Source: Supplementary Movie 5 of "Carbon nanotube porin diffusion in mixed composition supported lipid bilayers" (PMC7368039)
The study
The authors put carbon nanotube porins (CNTPs), short pieces of 1.5 nm wide carbon nanotube that insert into membranes as simplified models of channel proteins, into bilayers of two lipids, DOPC and DMPC, mixed in different ratios. They image them by high-speed atomic force microscopy (HS-AFM). There are no cells and no fluorescent markers.

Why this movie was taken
It is one of three movies (4 to 6) of bilayers with different lipid ratios, linked to a supplementary figure on the appearance of the bilayer. Here DOPC:DMPC is 70:30, on mica, in buffer at room temperature. Single panel, 128 x 128 pixels. The AFM signal is surface height; the paper identifies bumps on the bilayer as CNTPs. Brighter presumably means higher; no colour key is given. Imaging rate 2 frames per second (0.5 s per frame); 80 frames, so about 40 s if none are missing. No clock or scale bar is printed; the scale is on a figure not available here (typical scans in the paper were 200 or 300 nm wide).

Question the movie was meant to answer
How do the CNTPs behave over time in this lipid mixture, and does the surrounding bilayer look uniform or divided into distinct regions?

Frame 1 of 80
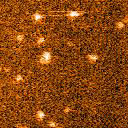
The system is a fluid sheet of two lipids resting on mica, with short carbon nanotubes threaded through it as stand-ins for channel proteins. A CNTP is held in place because its hydrophobic wall matches the lipid core, and an end that protrudes above the headgroups should register as a bump. Lateral motion is driven by thermal collisions and slowed by lipid viscosity, by drag from the nearby mica and by any contact with it. DOPC's kinked, unsaturated chains stay fluid far below room temperature, whereas pure DMPC freezes near 24 °C, so the experiment asks whether a 70:30 mix stays blended or sheds thicker, stiffer DMPC-rich patches that could steer the porins.

At the start, roughly a dozen porins or porin groups are scattered through the membrane without an obvious lattice. They differ in height and breadth; the largest, lobed bump may be several CNTPs together, though a tilted tube or tip broadening could also enlarge it. The bilayer between them shows no clear step or domain edge, consistent with mixed lipids, but its grainy height signal could hide shallow or small domains. Streaks beside one tall porin may reflect movement between scan lines or tip contact; one frame cannot establish mobility.

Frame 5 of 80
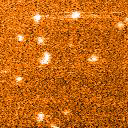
Over these 2 s the porins stay essentially where they were. Each CNTP keeps its neighbours, and the small shifts of most bumps run the same way, including those slipping past the lower edge, so slow drift of the sample explains them better than diffusion. In fluid supported bilayers, lipids typically diffuse at around 1 µm²/s and would cross a field this small in a fraction of a second. The porins are therefore much less mobile than the lipid around them is likely to be, probably because their lower ends drag on or stick to the mica. The largest bump keeps two lobes in a similar arrangement, which favours adjacent CNTPs held together, although its outline flickers.

The streaks recur on the scan lines crossing the two tall porins, which now points to tip contact rather than porins moving. The bilayer still shows no stable domain edge; its overall brightening comes and goes between frames, so it is not membrane thickening.

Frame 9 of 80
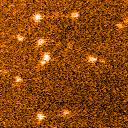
The CNTPs remain effectively anchored. Over these 2 s every porin keeps its neighbours, and displacements stay within about two pixels, no more than the jitter between neighbouring frames. If the field is 200 to 300 nm wide, that is under about 5 nm, so any thermal motion is a confined wobble rather than free diffusion. This fits lower ends held by the mica, though the frames cannot reveal the anchor.

A very low bump between the tall upper porin and the one at right centre recurs at the same spot, so it is probably a CNTP that barely protrudes rather than noise. The tall upper porin looks lower relative to its equally tall neighbour, and its streaks fade with it. Tilting or slight sinking could do this, but so could changed tip contact.

The two-lobed group persists with its axis unchanged, its lower lobe flickering. The bilayer still has no fixed boundary; its dimmer lower part grades smoothly and varies between frames, unlike a DMPC-rich domain.

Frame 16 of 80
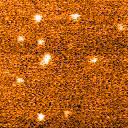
The CNTPs keep their arrangement for another 3.5 s, so their confinement now outlasts many lipid-diffusion times. Most shift by a nanometre or two in a shared direction, which again suggests residual drift rather than each porin wandering. Mica contact remains the likeliest brake, though a stiff, partly ordered membrane could also slow them.

The tall upper porin stays at only a little over half the bulk it had in the first few scans, when streaks surrounded it, so its lower appearance at frame 9 was not a passing flicker. It may have tilted or settled slightly, or the tip may have stopped catching on it. A small bump just right of the right-centre porin is distinct from frame 9 to about 11, then sinks close to the noise. It may be a CNTP that tilted, sank or briefly stood higher. The low bump farther up holds its site and height.

The two-lobed group keeps its axis, with no sign of separation. Dark bands in the bilayer change place between frames, so they do not mark DMPC-rich domains; the lipids still look mixed at this resolution.

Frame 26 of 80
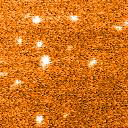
The CNTPs stay anchored relative to one another for another 5 s, even as the sample drifts. Nearly every porin shifts by a few nanometres in the same direction, so neighbour spacing barely changes. That is rigid motion of mica and membrane together, not diffusion. The porin at the upper right edge, already partly in view in the earlier scans, is carried further into the field by this drift, so it is not a fresh insertion.

The two-lobed group changes outline between scans and ends rounder, because its lower lobe is losing height. One CNTP of a pair may be tilting, sinking or drawing closer to its partner, or a single tilted tube may be standing up; the group does not split. The low bump between the tall upper and right-centre porins stays at its site, supporting a barely protruding CNTP. The small bump beside the right-centre porin has not clearly returned.

The bilayer's brightness swings without any persistent edge, so there is still no sign of DMPC-rich domains.

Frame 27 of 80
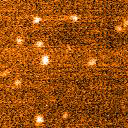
The CNTPs hold their places through this half second: each one sits within a few nanometres of where it was and keeps its neighbours, as expected if something, most likely the mica, still restrains them. The bilayer and most porins look lower together. A real thinning of the membrane would not be expected to lower the whole field within one scan, so a shift in the height baseline is the better reading. The darker band below the upper porins has straight, blocky margins set by scan lines and video compression, so it is not a DMPC-rich domain.

The two-lobed group is now compact, its lower lobe at about half its early height, which continues the change in place rather than showing a CNTP leaving. The small bump near the lower edge, weak in the previous scan, stands out again at the site it has held since the first scan, so it is another barely protruding CNTP, not a new insertion. The low bump left of and above the right-centre porin remains detectable.

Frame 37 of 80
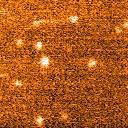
One CNTP begins to lose its hold while the others stay put over these 5 s. The upper-left porin steps a few nanometres sideways and downward at frame 34, returns sideways but stays displaced downward, and then falls to little more than half its earlier height by frame 37 as it smears along the scan lines. From frame 35 streaks also run along the lines it shares with the tall upper porin. This fits a CNTP tilting or jostling on a weakening anchor, although a push from the tip could do the same. The rest move only a nanometre or two in a shared downward direction, as slow drift of mica and membrane would carry them.

The porin just above the two-lobed group and the low bump above and left of the right-centre porin vary no more than measurement noise would make them, so neither shows a real change in protrusion. The two-lobed group stays compact, with its lower lobe still reduced, and does not split. The dark band below the upper porins does not persist, which supports a baseline effect; no stable DMPC-rich domain is resolved.

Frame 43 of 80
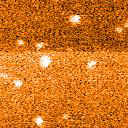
One CNTP comes loose while the others stay held. The upper-left porin, already displaced and smeared at frame 37, is only a faint trace half a second later, then is absent for the rest of the interval. In that same scan streaks run along its lines, and from the next scan the tall upper porin is broader and taller, with nearly twice its earlier bulk through frame 43. The gain is roughly two thirds of what the lost porin showed, and no other porin changes size, so the loose CNTP probably slid through the fluid lipid and lodged beside this neighbour, held by contact or a shared pinning site. The transit itself is not resolved, and the tall porin looked nearly as bulky in the first few scans, so removal or sinking of one porin with a coincident tilt of the other remains possible. The earlier wobble now looks like a weak anchor failing.

The other CNTPs keep their spacing. The sharp step across the bilayer at frame 43 is not a DMPC-rich domain: it runs straight along the scan lines across the whole field and was absent one frame earlier, so it is a height-baseline jump that also exaggerates the porins below it.

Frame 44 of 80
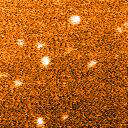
The CNTPs stay put through this half second, and the bilayer shows no lasting boundary. The height step of the previous frame is gone and the shading has reversed, with the lower membrane now reading lower. Lipids could in principle rearrange this fast, but a DMPC-rich domain would not be expected to vanish along a whole scan-line edge and leave every porin in place. This supports the baseline-jump reading, as does the way the two-lobed group and the porins at lower left and right centre look smaller again without moving.

The site of the lost upper-left porin remains empty, while the tall upper porin is still broad in the same place. That persistence is compatible with a second CNTP lodged beside it, but does not prove it, since tilt or altered tip contact would look similar. The low bump above and left of the right-centre porin is faintly visible again at its usual site, as expected for a barely protruding CNTP.

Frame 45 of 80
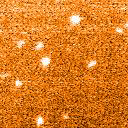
The CNTPs stay held for another half second while the bilayer around them still reads as one continuous sheet. The lower membrane, which looked sunken at frame 44, is back near the level of the rest, and no edge or patch remains where it was darkest. A thicker DMPC-rich domain should keep a boundary and a place of its own, so this recovery again points to a wandering height baseline. Nanometre-scale or short-lived lipid clusters could still be hidden in the grain.

Most porins look taller along with the membrane, so they have probably not risen out of it. The tall upper porin keeps its increased bulk and the lost porin's site is still empty, so whatever changed there has lasted, as a lodged second CNTP would. The right-centre porin keeps its slanted, elongated outline, as a steadily tilted CNTP or a close pair might. The low bump above and left of it is harder to pick out against the raised baseline but still stands above the membrane at its site.

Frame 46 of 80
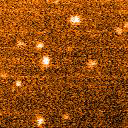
The CNTPs stay held for another half second: each sits within a few nanometres of its previous place, so the restraint that outlasts lipid diffusion is still working. The membrane and nearly all the porins read lower together, which again fits a falling height baseline better than thinning or sinking. The darker lower right grades smoothly into the rest, with no edge a DMPC-rich domain would need.

With the baseline down, the tall upper porin is less saturated and looks wider than it is high, with a faint hint of two side-by-side peaks. The dip between them is no larger than the noise, but the porin keeps about twice its bulk from before its neighbour vanished even at this low baseline, so the gain is not just the membrane reading high. That favours the lost porin having lodged there. The right-centre porin is fainter and less clearly slanted, so a steady tilt or pair is less certain than it looked at frame 45. The low bump above and left of it keeps its usual site, as a barely protruding CNTP would.

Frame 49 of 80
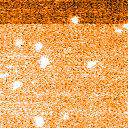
The CNTPs remain held in the membrane over these 1.5 s. Most shift a nanometre or two in a shared leftward direction while keeping their neighbours, as slow drift of mica and bilayer would produce. Nearly the whole sheet reads much higher at frame 49, but its boundary runs straight along one scan line, as at frame 43. This is another height-baseline jump, not a DMPC-rich domain forming, and it makes the porins below it look larger and taller.

The tall upper porin was traced mostly before that jump, so its change is more informative: still wide at frame 47, it is narrower and rounder by frame 49, yet its bulk stays nearly twice what it was before its neighbour vanished. A pair that packs more tightly or turns would look like this, so the rounding does not argue against a lodged second CNTP, though altered tip contact could also change the outline. The lost porin's old site stays empty. The right-centre porin's slant returns at frames 47 and 49, so a tilted CNTP or close pair regains some support.

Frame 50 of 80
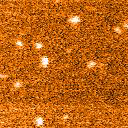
The CNTPs stay held for another half second, each within a few nanometres of its previous place, while the bilayer still reads as one continuous sheet. The raised level of frame 49 has gone, leaving no edge where the step ran and no displaced porins, so lipid reorganisation into a DMPC-rich domain remains an unlikely cause. The slightly darker lower right again grades smoothly into its surroundings.

The tall upper porin is wide again, with a lower shoulder on its left side, while its bulk is unchanged. An outline that varies at constant bulk fits two CNTPs shifting against each other, although one CNTP tilting or uneven tip contact is not excluded; the lost porin's old site stays empty.

The right-centre porin keeps its slant even with the baseline down, modestly supporting a tilted CNTP or close pair. The two-lobed group stays compact and unsplit.

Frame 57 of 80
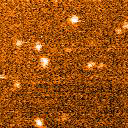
A barely protruding CNTP beside the right-centre porin has come up into view. The small bump is faint at frame 50, then stands clearly above the membrane in every following scan, at a nearly constant spacing from its neighbour and at the same site where a bump showed briefly around frames 9 to 11. No bump is seen travelling there, so a CNTP that stayed in place and has now risen or tilted into a more exposed posture fits better than loss and replacement, although deeper tip contact before could have hidden it. The steady gap also suggests that the two are separately held.

The tall upper porin becomes more compact during these scans but keeps nearly twice its bulk from before the upper-left porin vanished, so its rounding is no sign that a lodged CNTP has left; the lost porin's site remains empty. The right-centre porin's slant flattens and varies, so its tilt is not fixed.

The other CNTPs keep their neighbours. The bilayer's brief steps at frames 51 and 53 follow scan lines and leave no lasting edge, so no DMPC-rich domain is resolved.

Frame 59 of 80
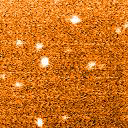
The CNTPs stay held for another second, each within a few nanometres of its place and with the same neighbours, while the bilayer still reads as one continuous sheet. The dark, streaked lower membrane of frame 57 evens out by frame 58, and the whole sheet reads higher by frame 59 with only a smooth gradient. No patch keeps a boundary, so a shifting height baseline remains likelier than membrane thickening or a DMPC-rich domain.

The barely protruding CNTPs keep their sites. The one beside the right-centre porin is diffuse and lower at frame 58 and partly recovers at 59, within the more exposed posture it took up after frame 50. The one above and left of it and the one near the lower edge vary only as much as the noise, so neither shows real bobbing.

The tall upper porin widens again at frame 59 with its bulk unchanged, which remains compatible with a lodged second CNTP. The formerly two-lobed group is still a single compact oval, without separating.

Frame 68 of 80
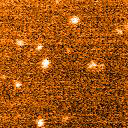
The CNTPs remain held over these 4.5 s while the lipid around them still shows no lasting division. Each porin stays within a few nanometres of its earlier place, mostly drifting slightly downward, and keeps its neighbours, so none has visibly come loose since the upper-left one, whose site stays empty. The restraint therefore probably varies from porin to porin, with most held firmly enough to outlast the movie so far.

The tall upper porin varies in width, but its bulk does not follow the rise and fall of the sheet and remains nearly twice what it was before the upper-left porin vanished, so the height baseline does not explain the gain and a lodged second CNTP stays the better reading. The small bump beside the right-centre porin weakens near frame 61 and is clear at frame 68 although the baseline has dropped, at unchanged spacing, which supports a separately held CNTP.

The two-lobed group remains compact: small changes of outline continue, but the lower lobe of the early scans has not come back. The lower membrane darkens, recovers and darkens with no fixed edge, unlike a DMPC-rich domain.

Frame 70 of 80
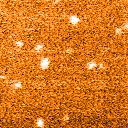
The CNTPs stay held for another second, each within a few nanometres of its place, and the lipid sheet still shows no lasting division. The dark lower membrane of frame 68 partly lifts at frame 69, with a straight scan-line edge near the bottom, and nearly the whole sheet reads high by frame 70. No patch keeps a boundary, so a moving height baseline still explains this better than DMPC-rich lipid.

The barely protruding CNTP beside the right-centre porin is somewhat weaker at frame 69 and distinct at frame 70 at much the same spacing, so it keeps the more exposed posture it has held for about 10 s. The left porin narrows at frame 69 and recovers without a clear change in height, so it was probably traced unevenly. A one-line streak at the left edge at frame 69 is too brief to identify as a free CNTP rather than tip contact. It differs from the low bump cut by the left edge lower down, which has stayed in place since the start and is probably a CNTP straddling the edge.

The tall upper porin keeps its enlarged bulk whether its surroundings read low or high, as a lodged pair would.

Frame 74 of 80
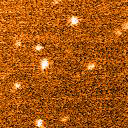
The barely protruding CNTP beside the right-centre porin drops out of view. After about 10 s standing clearly above the membrane it falls close to the noise at frame 71 and stays there through frame 74, while its taller neighbour is unchanged. The speed, within about one scan, fits a tube that tilts or sinks back at its site better than a gradual fade, though a change in how the tip passes over it cannot be excluded; a departure would look the same so far.

The other CNTPs stay within a few nanometres of their places, and the lipid still looks mixed. The membrane reads low above and high below at frame 73, then nearly the reverse half a second later. Both transitions follow the scan lines and leave the porins in place, so a shifting baseline remains likelier than DMPC-rich lipid.

The left porin looks fainter at frame 74, but its height is still within the scatter it has shown throughout, so this does not show loosening. The low bump cut by the left edge, present since the start, is still there at frame 73, which supports a CNTP straddling the edge.

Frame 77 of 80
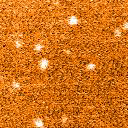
The CNTPs keep their sites for another 1.5 s, many edging slightly leftward as drift would carry them. The left CNTP looks stronger at frame 75 and again at 77, always at the same site, with height changes no larger than the noise, so it is neither sinking nor coming loose.

The right-centre porin changes from slanted at frame 76 to compact at 77, and the two-lobed group stays a compact oval without splitting, consistent with motion about held sites or uneven tracing. The barely protruding CNTP above and left of the right-centre porin holds its site, but the one beside the right-centre porin remains undetected even with the baseline high. The first therefore keeps a steady posture while the second has stayed hidden since frame 71, so its position or presence is uncertain.

The low-reading area moves from the lower to the upper bilayer and then evens out, leaving no domain edge.

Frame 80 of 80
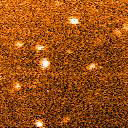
The CNTPs end the movie still held, while the lipid around them shows no lasting division. Over this last 1.5 s most porins shift a nanometre or two to the right together, reversing the recent leftward creep, as drift of mica and membrane would produce. The sheet reads progressively lower, most strongly toward the bottom, but without a domain edge, so a falling baseline remains likelier than thinning.

The tall upper porin goes from round to wide and flat, but it ends the movie well above its bulk before the upper-left porin vanished, so a lodged pair remains the better reading, with tilt or tip contact as alternatives. The signal beside the right-centre porin is no stronger than noise, so whether the barely protruding CNTP is still there cannot be told. A one-line speck right of the two-lobed group at frame 79 is too brief to call a mobile CNTP.

Across about 40 s, one porin left its site and the rest held theirs to within a few nanometres, probably restrained by the mica, though the 30% DMPC may add drag. The 70:30 bilayer looks uniform at this resolution, though nanoscale clusters could be hidden.

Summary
Carbon nanotube porins sit in a two-lipid sheet because their hydrophobic walls match its core, and protruding ends register as bumps. Lipids in such bilayers diffuse at a few µm²/s (about 3.1 for DOPC on mica, quoted in PMC5449062), yet these CNTPs barely move relative to one another over about 40 s. They share a drift of roughly 12 to 17 nm if the field is 200 to 300 nm wide, mostly in the first half, and keep their spacing to within a few nanometres. Their lower ends probably catch on the mica, although drag from a DMPC-rich mixture could contribute.

One CNTP is the exception. The upper-left porin steps aside at frame 34, loses height and smears by 18 s (frame 37), is a faint trace at 18.5 s and is then gone for good. From 19 s the tall upper porin has nearly twice its former bulk and keeps it to the end, so the loose CNTP probably lodged there. The transit is unresolved, and loss by sinking or by the tip, with a coincident change in the tall porin, is possible. Most other bumps vary in height little more than noise. Bright and dark bands in the bilayer follow scan lines and vanish within a scan or so, so they are baseline shifts rather than lipid domains.

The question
The movie answers partly. On behaviour it is fairly clear: nearly all CNTPs stay confined, as the matching arrangements in frames 1, 27, 46, 59 and 80 show, and one leaves its site between frames 37 and 39. It does not show what holds them. CNTPs can move in supported membranes (cited in PMC10880049), and in the study's 80:20 movie two CNTPs change their separation by tens of nanometres, so immobility is not general. The DMPC fraction and local pinning cannot be separated from this movie alone.

On the bilayer, no lasting edge or patch appears, so the 70:30 mixture looks uniform at this resolution. A fixed patch some 50 to 70 nm across, raised by only about 6% of a typical bump's height, should have shown in the averaged scans. The apparent steps at frames 43, 49 and 73 do not persist. Small, mobile or brief DMPC-rich domains could still be hidden, and a domain larger than the field would show no boundary.

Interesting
First, one CNTP escaped while its neighbours held, after wobbling and losing height, and its neighbour then stayed enlarged. Anchoring may vary between porins and fail stepwise, and a freed CNTP may be caught by another; in simulations CNTPs in lipid readily cluster, with lipid trapped between them (PMC10880049). I am confident of the loss, and moderately so of the merger: the gain coincides with it and no other bump changes, but the tall porin also looked nearly as bulky in the first few scans. Faster line scans, varied tip force and a polymer-cushioned bilayer would separate mica release from tip removal.

Second, the barely protruding CNTP beside the right-centre porin behaves like a switch: it shows around frames 9 to 11, stands clear from about frame 50 to 70, and drops out within about a scan. The low bump above and left of that porin stays at a constant height, so this is not general noise. The switching CNTP may tilt or bob between exposed and hidden postures. I am fairly sure of the change in signal, less sure of the motion. Height traces with the tip parked over the site, against bare bilayer, would test it.

Third, the two-lobed group loses its lower lobe over roughly the first 15 s and stays a compact oval afterwards, without splitting. Two CNTPs may have drawn together or one sunk, or a single tilted tube may have stood up; this is a guess. Sharper tips, and counting clusters at different CNTP densities, would help.

